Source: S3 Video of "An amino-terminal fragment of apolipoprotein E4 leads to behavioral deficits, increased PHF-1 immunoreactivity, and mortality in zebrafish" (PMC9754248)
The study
The authors bathe wild-type zebrafish embryos, from 24 hours post-fertilization (hpf) and for 24 h, in a piece of a human protein linked to Alzheimer's disease risk: the amino-terminal fragment of apolipoprotein E4 (nApoE4 1-151). They compare them with untreated embryos and with embryos given the matching ApoE3 fragment, which differs by one amino acid, and examine development, survival, tissue staining and behaviour.

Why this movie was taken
It is a raw example from the touch-evoked movement response test. One larva at 72 hpf, captioned as nApoE4 1-151-treated (25 µg/ml in this test), lies in a 14 mm round glass-bottom dish of E3 medium after 2 min of acclimation. From the start of recording it is tapped lightly with a blunt probe every 15 s. Videos were recorded for 2 min with a Moticam camera and an LED light ring. Single panel, ordinary light, no fluorescent marker, no printed clock or scale bar. S2 Video has the same caption, so the treatment label rests on the caption alone.

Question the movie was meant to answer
Does the larva move when touched, how often, and how far and for how long?

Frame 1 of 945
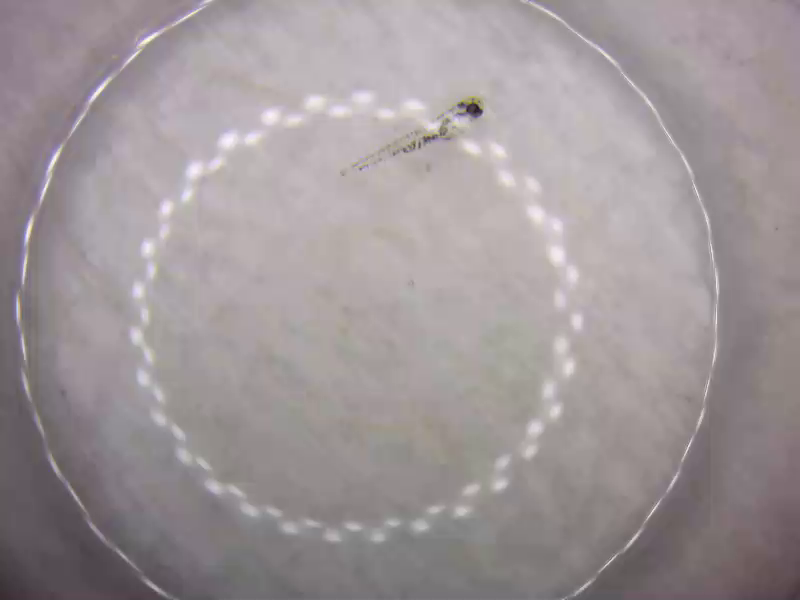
The larva is at rest, with its trunk and tail extended nearly straight and no probe in view, so this frame gives a posture before any visible touch; a single frame cannot show whether it is already moving.

The test probes a short chain from skin to muscle. In zebrafish of this age, touch excites trigeminal sensory neurons in the head or Rohon-Beard neurons in the trunk and tail. These drive hindbrain reticulospinal neurons, including the Mauthner cells, and spinal interneurons. Motor neurons then contract the muscle on one side while crossed inhibition silences the other, bending the body within milliseconds. Alternating contractions follow and propel the fish away. A failed response could therefore arise in sensory neurons, central circuits, neuromuscular junctions or muscle, and the tap itself must make contact.

Development has clearly proceeded: the larva is out of its chorion, its eye is heavily pigmented, and melanophores line the trunk and tail. Seeing one prominent eye suggests it lies partly on its side, which is common before the swim bladder inflates and is not by itself a sign of toxicity. Nothing here reveals an nApoE4 effect; the coming taps will test whether the circuit can start and sustain swimming.

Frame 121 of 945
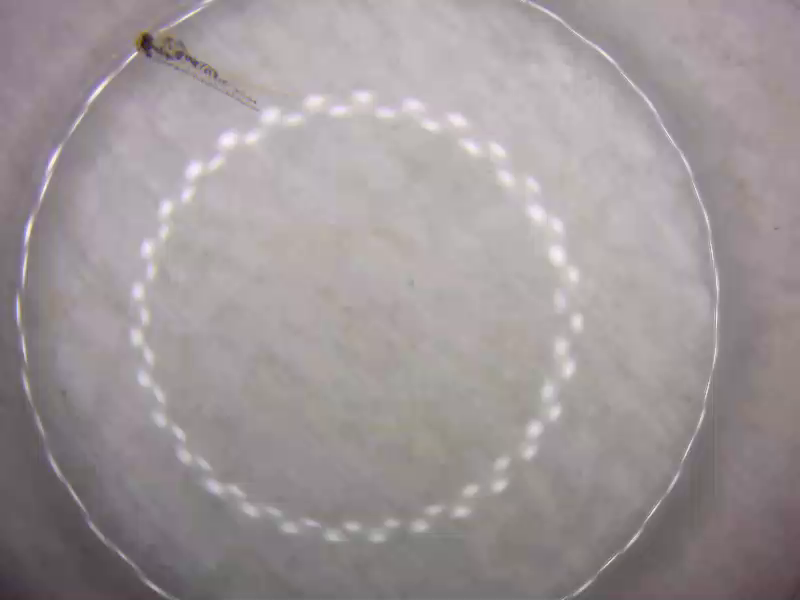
The larva answers the first visible tap with an escape, so its touch-to-muscle chain works from end to end, at least once. It stays at rest while the probe enters the water near its snout and lies there for about a second, and leaves only once the tip reaches its eye. Within about a quarter of a second (if the recording lasts 2 min) it is nearly two body lengths away, with its trunk curved and its heading turned by well over 90°; just as quickly again its head is at the dish wall. The bend, turn and distance show active swimming rather than a push, though the first C-bend falls between views.

Touch to the head probably excited trigeminal neurons, which recruited the Mauthner cell and its hindbrain relatives to turn the body away, with spinal circuits then driving the swim. The quiet while the probe was already in the water makes hair cells a less likely trigger than skin.

In mid-swim both eyes show from above, but at the wall only one does: the larva probably rights itself while swimming and rolls over when it stops. The wall may have cut the swim short. One response does not exclude a subtler nApoE4 effect on reliability or endurance.

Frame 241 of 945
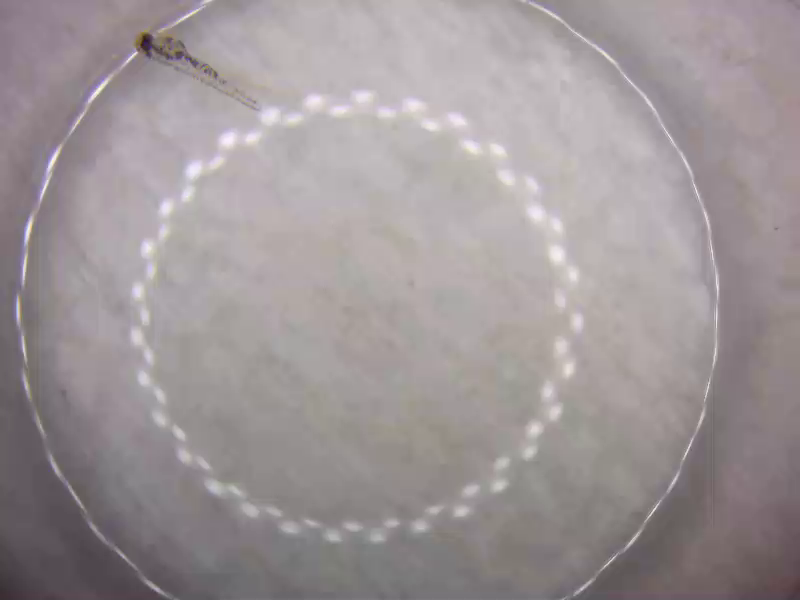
The larva rests throughout this interval, with its head still at the dish wall, its trunk and tail straight and no lasting change of position or heading. If the recording lasts the stated 2 min, that is roughly 15 s of quiet. No probe is visible, so this stillness is not a failed touch response, although a very brief tap or twitch could be missed between the views.

The escape has therefore ended without visible rebound swimming. Escape commands from the hindbrain are brief, and the spinal swimming circuit usually falls silent once that drive fades. Untreated larvae at 72 hpf also spend most of their time still, swimming spontaneously only now and then, so this inactivity does not point to nApoE4. The next visible touch will show whether the larva can respond again, and whether the wall restricts its path.

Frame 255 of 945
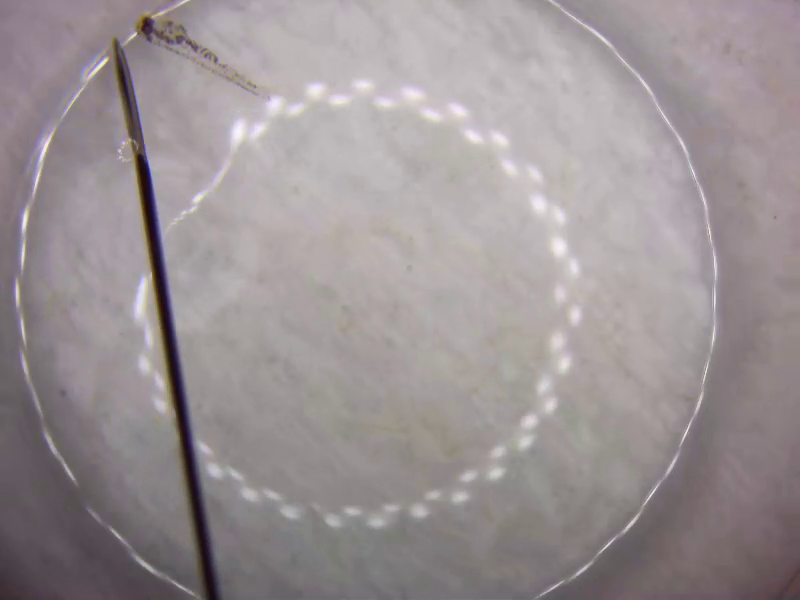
The larva stays at rest while the probe enters the water and comes close to its head, so nothing so far has pushed its escape circuit past threshold. Its trunk and tail stay straight and it keeps its heading. The slight displacement at the end matches a shift of the whole dish, so it is not evidence of swimming.

The probe tip ends a short distance from the head, without clear contact, so this is not yet a failed touch response. The approach does test weaker cues: a passing shadow, vibration from the dish, and water movement as the probe breaks the surface. None evokes visible swimming, which slightly favours direct skin contact over hair-cell input as the main trigger of the first escape. In other work, acoustic startle is still immature around 72 hpf, so this quiet is probably ordinary for the age and does not point to nApoE4. The informative moment is contact with the head.

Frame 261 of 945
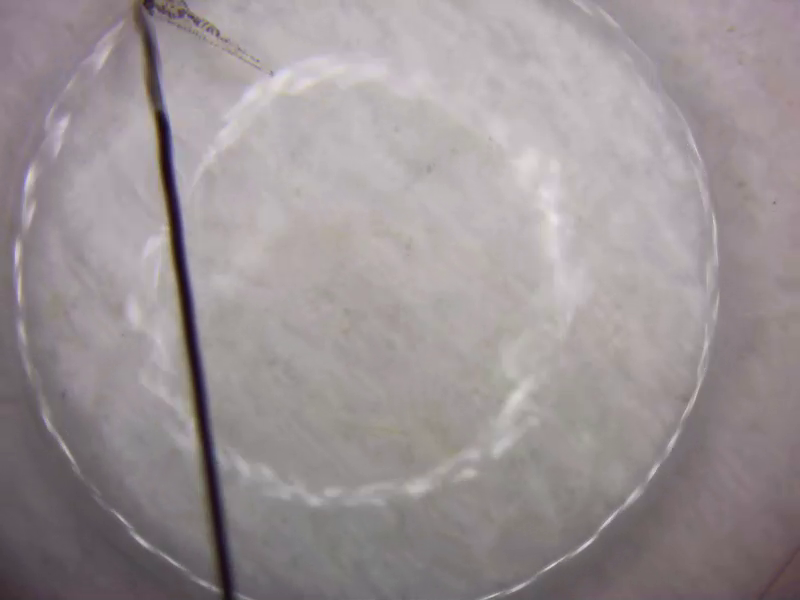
The larva still has not launched an escape, although the probe now comes up to its snout. Its trunk and tail stay straight, with the same heading, while larva and dish rim slide together by about a sixth of a body length in the direction the probe is pushing. The tip lies at the rim beside the head as this happens, so much of its force is probably going into the dish wall rather than the skin, and the larva is carried passively.

Trigeminal-to-Mauthner escapes in other zebrafish larvae usually begin within tens of milliseconds of effective contact. If the recording lasts about 2 min, successive frames are roughly 0.13 s apart, so a strong touch should already show a bend. A gap is still visible just before the final view, in which ripples and the frame edge hide the tip, so light contact remains possible and reduced sensory or central excitability cannot be excluded. The jolt to the dish and the rippled surface are real stimuli for hair cells, yet they evoke no visible swimming, which further weakens the hair-cell explanation of the first escape. It is too early to call a failed response.

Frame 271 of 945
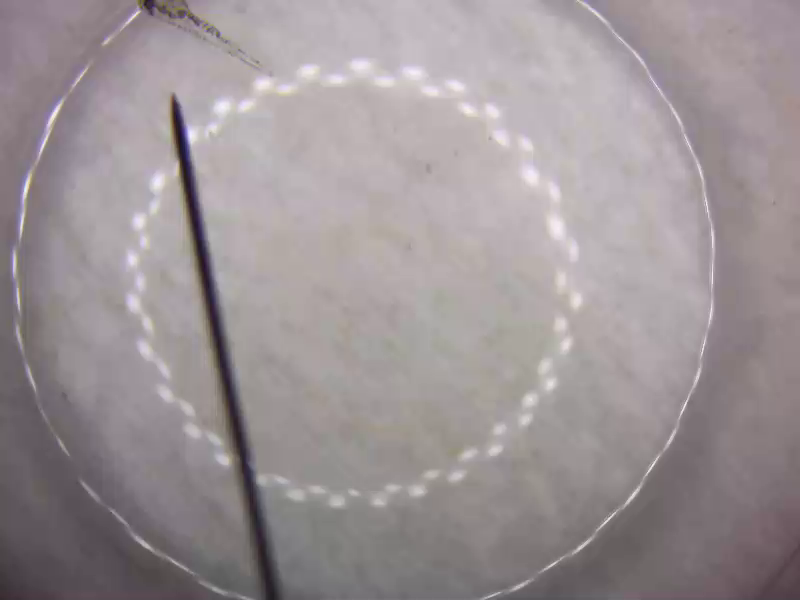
The larva does not escape from this second visible tap. The probe stays at its snout for about half a second and is then withdrawn, yet the trunk and tail remain straight and the head stays against the wall. Its slight displacement again matches that of the dish. A brief twitch could fall between frames, but sustained swimming or a lasting turn would have shown.

This now counts as a non-response to the approach, though skin contact remains unproven because depth cannot be judged. If the tip did touch, trigeminal input probably failed to bring the hindbrain escape neurons to threshold. A weak or slow press could explain this, since touch receptors favour abrupt deformation; so could reduced sensory or central excitability after the first escape. The earlier swim makes complete paralysis or muscle failure unlikely. An nApoE4 effect on reliability is possible, but one omission cannot separate it from uneven tapping; untreated larvae also miss some touches.

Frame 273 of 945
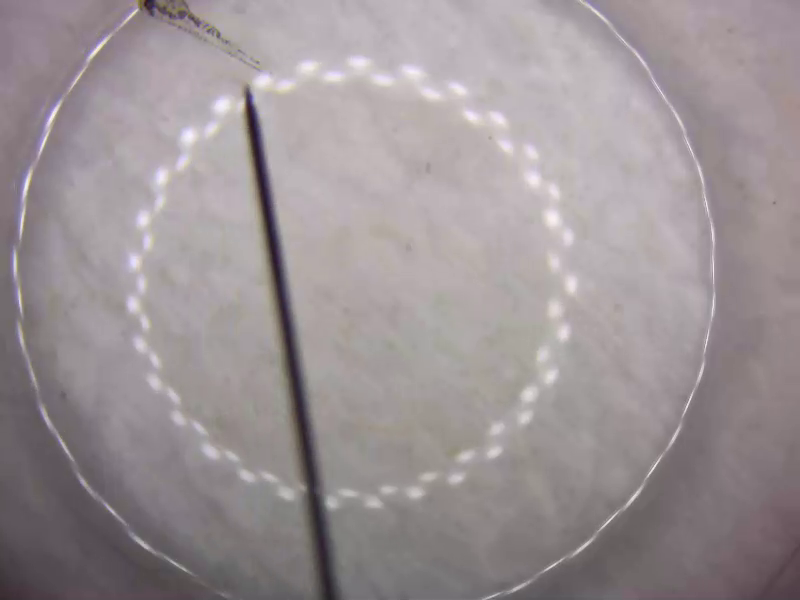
The larva stays at rest while the probe shifts toward its tail tip in roughly a quarter of a second. The head keeps its place at the wall, the trunk stays straight and the tail does not move. The probe is now out of the water, since the reflected light ring is undistorted around it, so this pass can have delivered neither touch nor water flow. At most it moved a shadow over the larva, which evoked no visible swimming. The experimenter is apparently re-aiming after the unanswered approach to the head.

Touch here would test a different entrance to the circuit. Rohon-Beard neurons, probably with some early dorsal root ganglion neurons, supply the tail skin and excite spinal interneurons as well as the hindbrain. In other larval zebrafish, tail stimulation recruits the Mauthner cell without the segmental homologs that head stimulation also activates (PMC8503961). A tail response would suggest the earlier omission lay in head contact or trigeminal input. No touch has occurred yet, so this is not a failure.

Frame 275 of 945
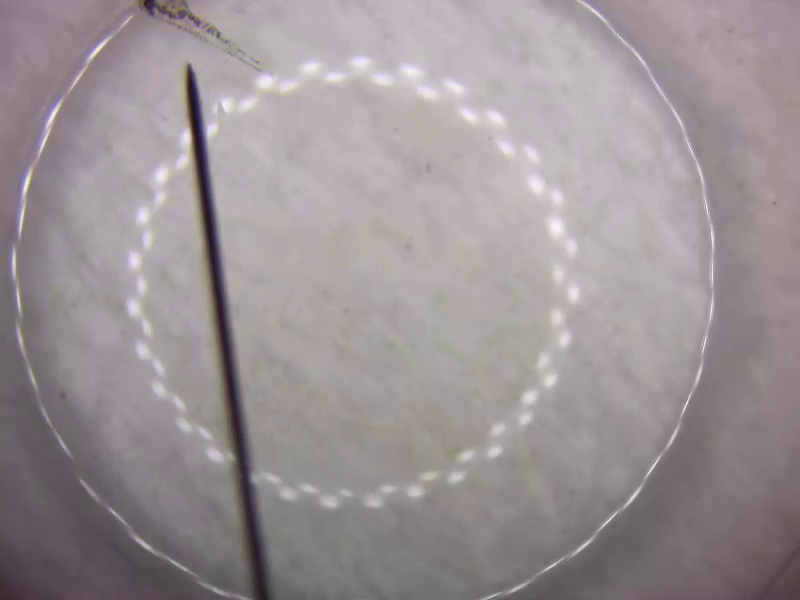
The larva remains at rest as the probe passes from near its tail tip to a position beside its trunk, still separated from the skin by a clear gap. Its body stays straight and its head stays at the wall, with no bend or displacement over about a quarter of a second. The reflected light ring stays undistorted, so the probe is moving above the water; this is neither a failed touch response nor a test of Rohon-Beard input, and the tip was probably only passing the tail.

For the same reason the first lateral-line neuromasts, already in place along the flank by 72 hpf, receive little or no flow from this sweep. Vision is the main sense it could reach, as a thin moving shadow. That such a weak cue does not start swimming is unsurprising and says nothing specific about nApoE4.

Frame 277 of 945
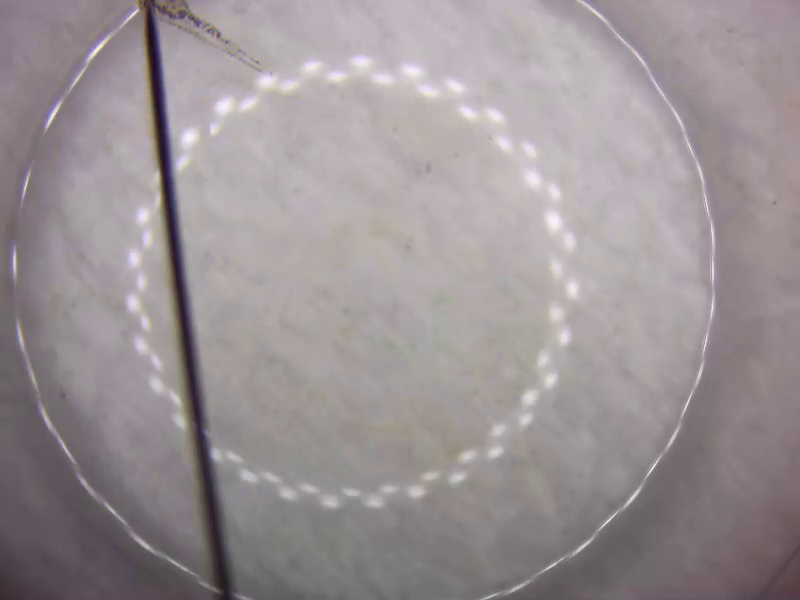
The larva has not visibly answered as the probe returns to overlap its head after crossing from beside the trunk in about a quarter of a second. Its trunk and tail stay straight, and it keeps its heading against the wall. The experimenter was evidently re-aiming at the head, so no tail touch took place.

The overlap is not yet a touch. The reflected light ring is undistorted along the probe, so the tip still hangs above the water and only its image crosses the head. The trigeminal neurons have therefore received no second mechanical stimulus, and the stillness says nothing about their threshold or that of the Mauthner cell. It shows only that a dark object passing close overhead does not set off an escape in this larva. When the tip is lowered, a fast approach should excite touch receptors better than a slow press, because rapidly adapting receptors respond mainly to abrupt skin deformation.

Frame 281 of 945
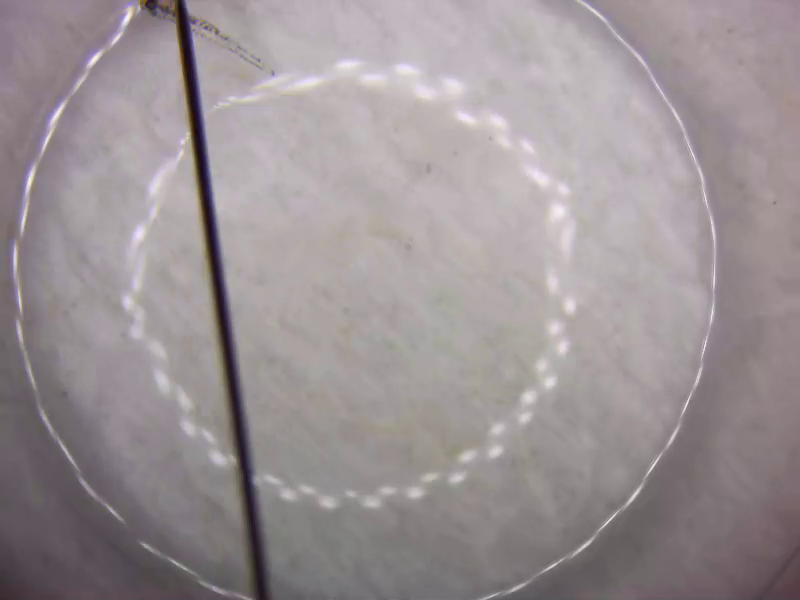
The larva still does not launch an escape as the probe is lowered to the water over the front of its body. It is motionless under the probe at first. Then the probe sweeps from its head to across the front of its trunk within about a quarter of a second, and the water surface bends sharply along the shaft. The tail tip stays within a few hundredths of a body length and the heading is unchanged, so any small apparent shift is best explained by refraction through the deformed surface rather than by a push or a twitch.

No submerged length of probe is visible over the larva, and the tip lies beyond the edge of the view, so skin contact is unproven. What has certainly been delivered is a surface disturbance very close to the body. Hair cells of the lateral line and inner ear could sense it, but it has not brought the hindbrain escape neurons to threshold. This is a further weak-cue test passed in silence, not yet a failed touch response, and no nApoE4 cause can be inferred.

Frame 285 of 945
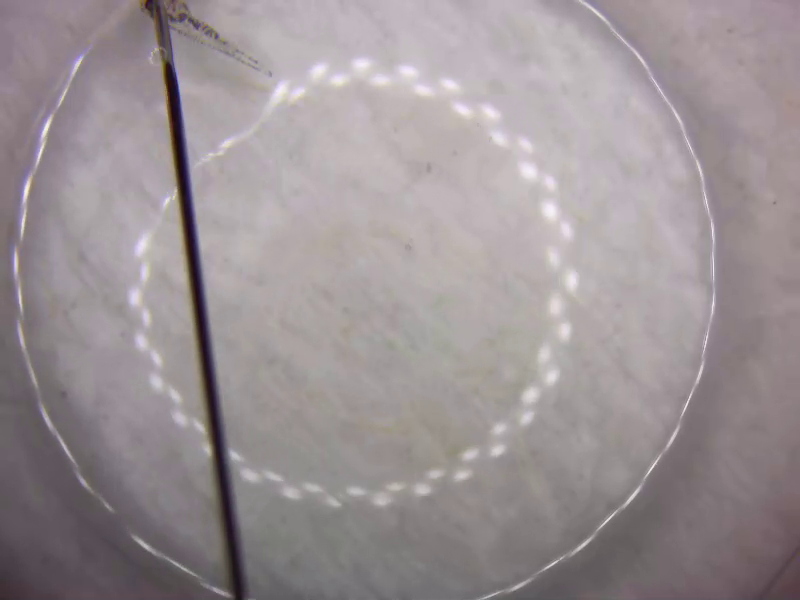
The larva still does not launch an escape as the probe moves back from the front of its trunk to its head, over about half a second, and goes properly into the water. A submerged length of shaft now shows beside and over the head for the first time in this series of passes. The trunk and tail stay nearly straight, with the same heading and no measurable displacement, although a brief twitch could be missed.

Only now is the head open to real mechanical stimulation: flow from the moving shaft, and perhaps contact with it. A trigeminal-to-Mauthner escape would normally follow effective contact within tens of milliseconds. None is visible yet, but the moment of contact is hidden because tip and snout lie at the edge of the view. The earlier passes took place in air or at the surface, so they do not count as unanswered touches, and there is so far little reason to invoke fatigue of the escape neurons or nApoE4.

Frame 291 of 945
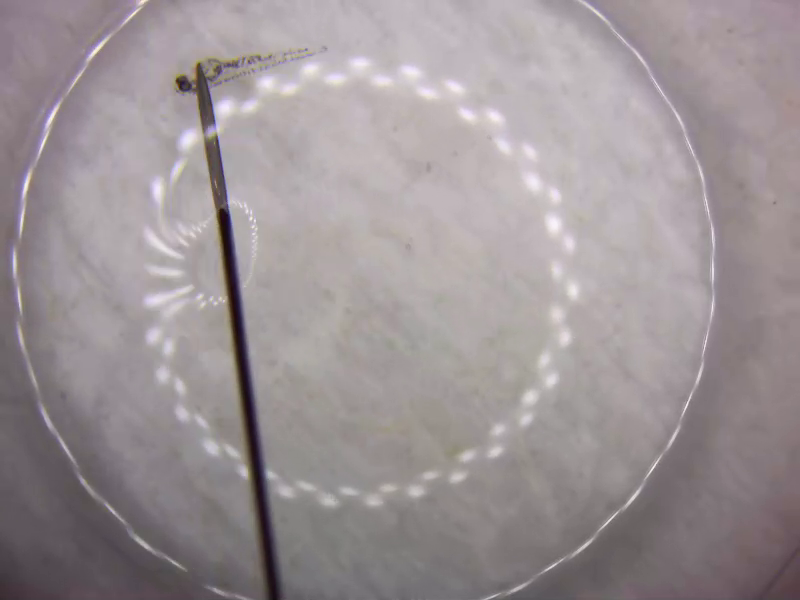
The larva is being pulled away from the wall and is still not escaping. Over roughly 0.8 s its head follows the probe about half a body length into the dish, and its axis swings by about 40°, while the dish rim and specks stay put. Its trunk stays straight, and it moves sideways and tail-first. Tail beats would drive it forward, and an escape would cover this distance in a fraction of the time. This is therefore passive transport, not to be scored as a response.

Such tight coupling makes skin contact much more likely than in the earlier approaches, although dragged water may help. Trigeminal and anterior Rohon-Beard endings were probably stimulated, so failure to recruit the escape neurons is now more credible. Slow, sustained pressure remains a weaker trigger than an abrupt tap, and repetition may have depressed the circuit, so reduced excitability from nApoE4 is possible but unproven. Freed from the wall, the larva now has room to swim if it responds.

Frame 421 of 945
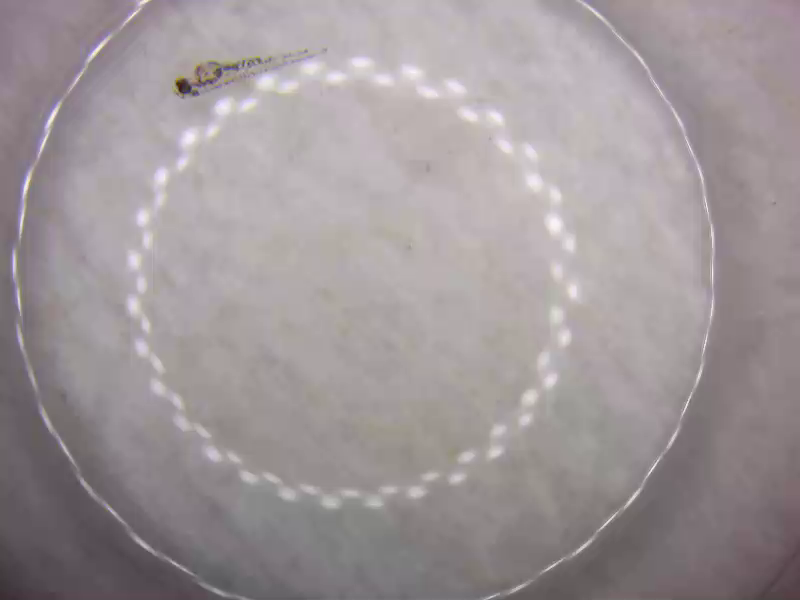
The larva stays where the probe left it, so the second round of stimulation ends without a visible escape. The probe is withdrawn, and for roughly 16 s the head, straight trunk and tail keep the same position and heading. The larva moved while the probe moved it and has not travelled since, which supports the earlier reading of passive transport. A delayed or rebound swim would have displaced it; only a brief twitch could be missed.

No new tap is seen, so this stillness is not another failure. It does show that the wall was not what kept the larva still, since it now has open water around it. The spinal swimming circuit probably remains silent for lack of descending drive, as in ordinary rest at this age. The pause should also let any synaptic depression from the clustered contacts at least partly recover. A brisk response to the next tap would favour weak stimulation or temporary depression over a lasting deficit; another omission would make reduced excitability, from nApoE4 or otherwise, more plausible.

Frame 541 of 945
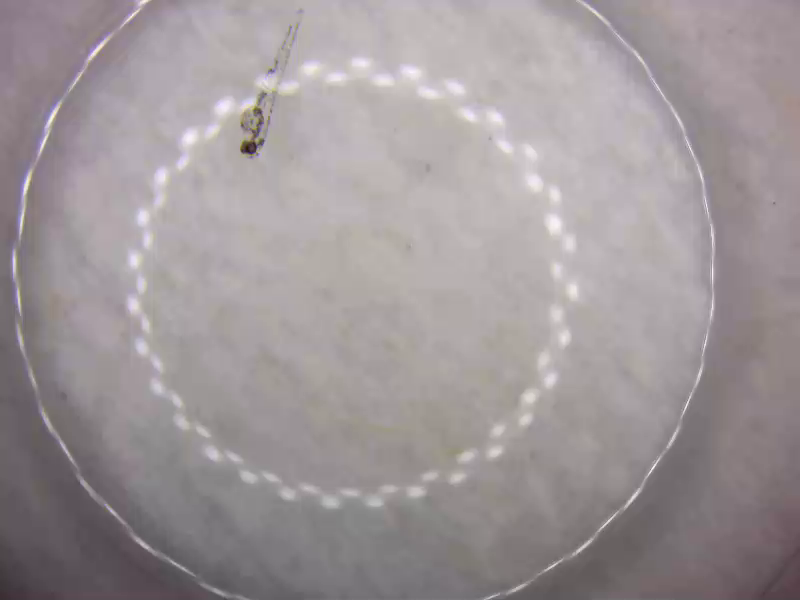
The larva is touched on the head and moved twice, and still does not escape. It rests until the probe enters the water ahead of its snout. The tip then meets the head beside the eye and pushes it aside by about a tenth of a body length; it stays there for about half a second, and the larva keeps its straight posture. Next the probe swings round to the other side of the head and draws back. For about a second the head goes with it step by step, over half a body length, while the body pivots about 55° toward the dish interior. The movement stops as soon as the probe lets go, and the larva then lies still and straight.

This is passive transport, with no tail beat and no travel beyond the probe. Because the head moves only with the probe, contact is as good as certain, so trigeminal endings were very probably stimulated without recruiting the hindbrain escape neurons. Slow, sustained pressure may explain this, since touch receptors favour abrupt deformation. Simple fatigue fits less well: rest preceded these contacts, and habituation of the touch escape was produced elsewhere with 120 pulses at one per second (PMC6449028). A raised threshold, from nApoE4 or otherwise, is possible but unproven.

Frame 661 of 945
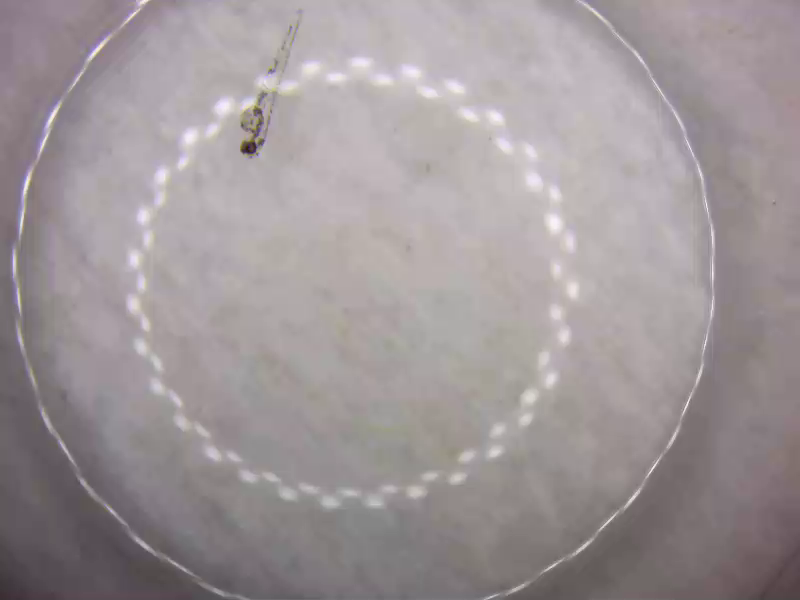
The larva stays at rest for about 15 s, with its head, straight trunk and tail exactly where the third visible stimulation left them. No delayed or rebound swim followed the head contacts. The pivot that ended them was the probe's work, and since the probe left, the larva has added nothing of its own.

No probe enters the view at any point in this interval, so there was no touch to answer and the stillness is not a failed response. The nominal 15 s spacing of taps does not match what is seen: on the assumption of a 2 min recording, the visible rounds have come well over 20 s apart.

The spinal swimming circuit is probably silent for lack of descending drive, as in ordinary rest at this age. Quiet between touches does not point to nApoE4. The pause again gives sensory synapses and escape neurons time to recover before the next contact.

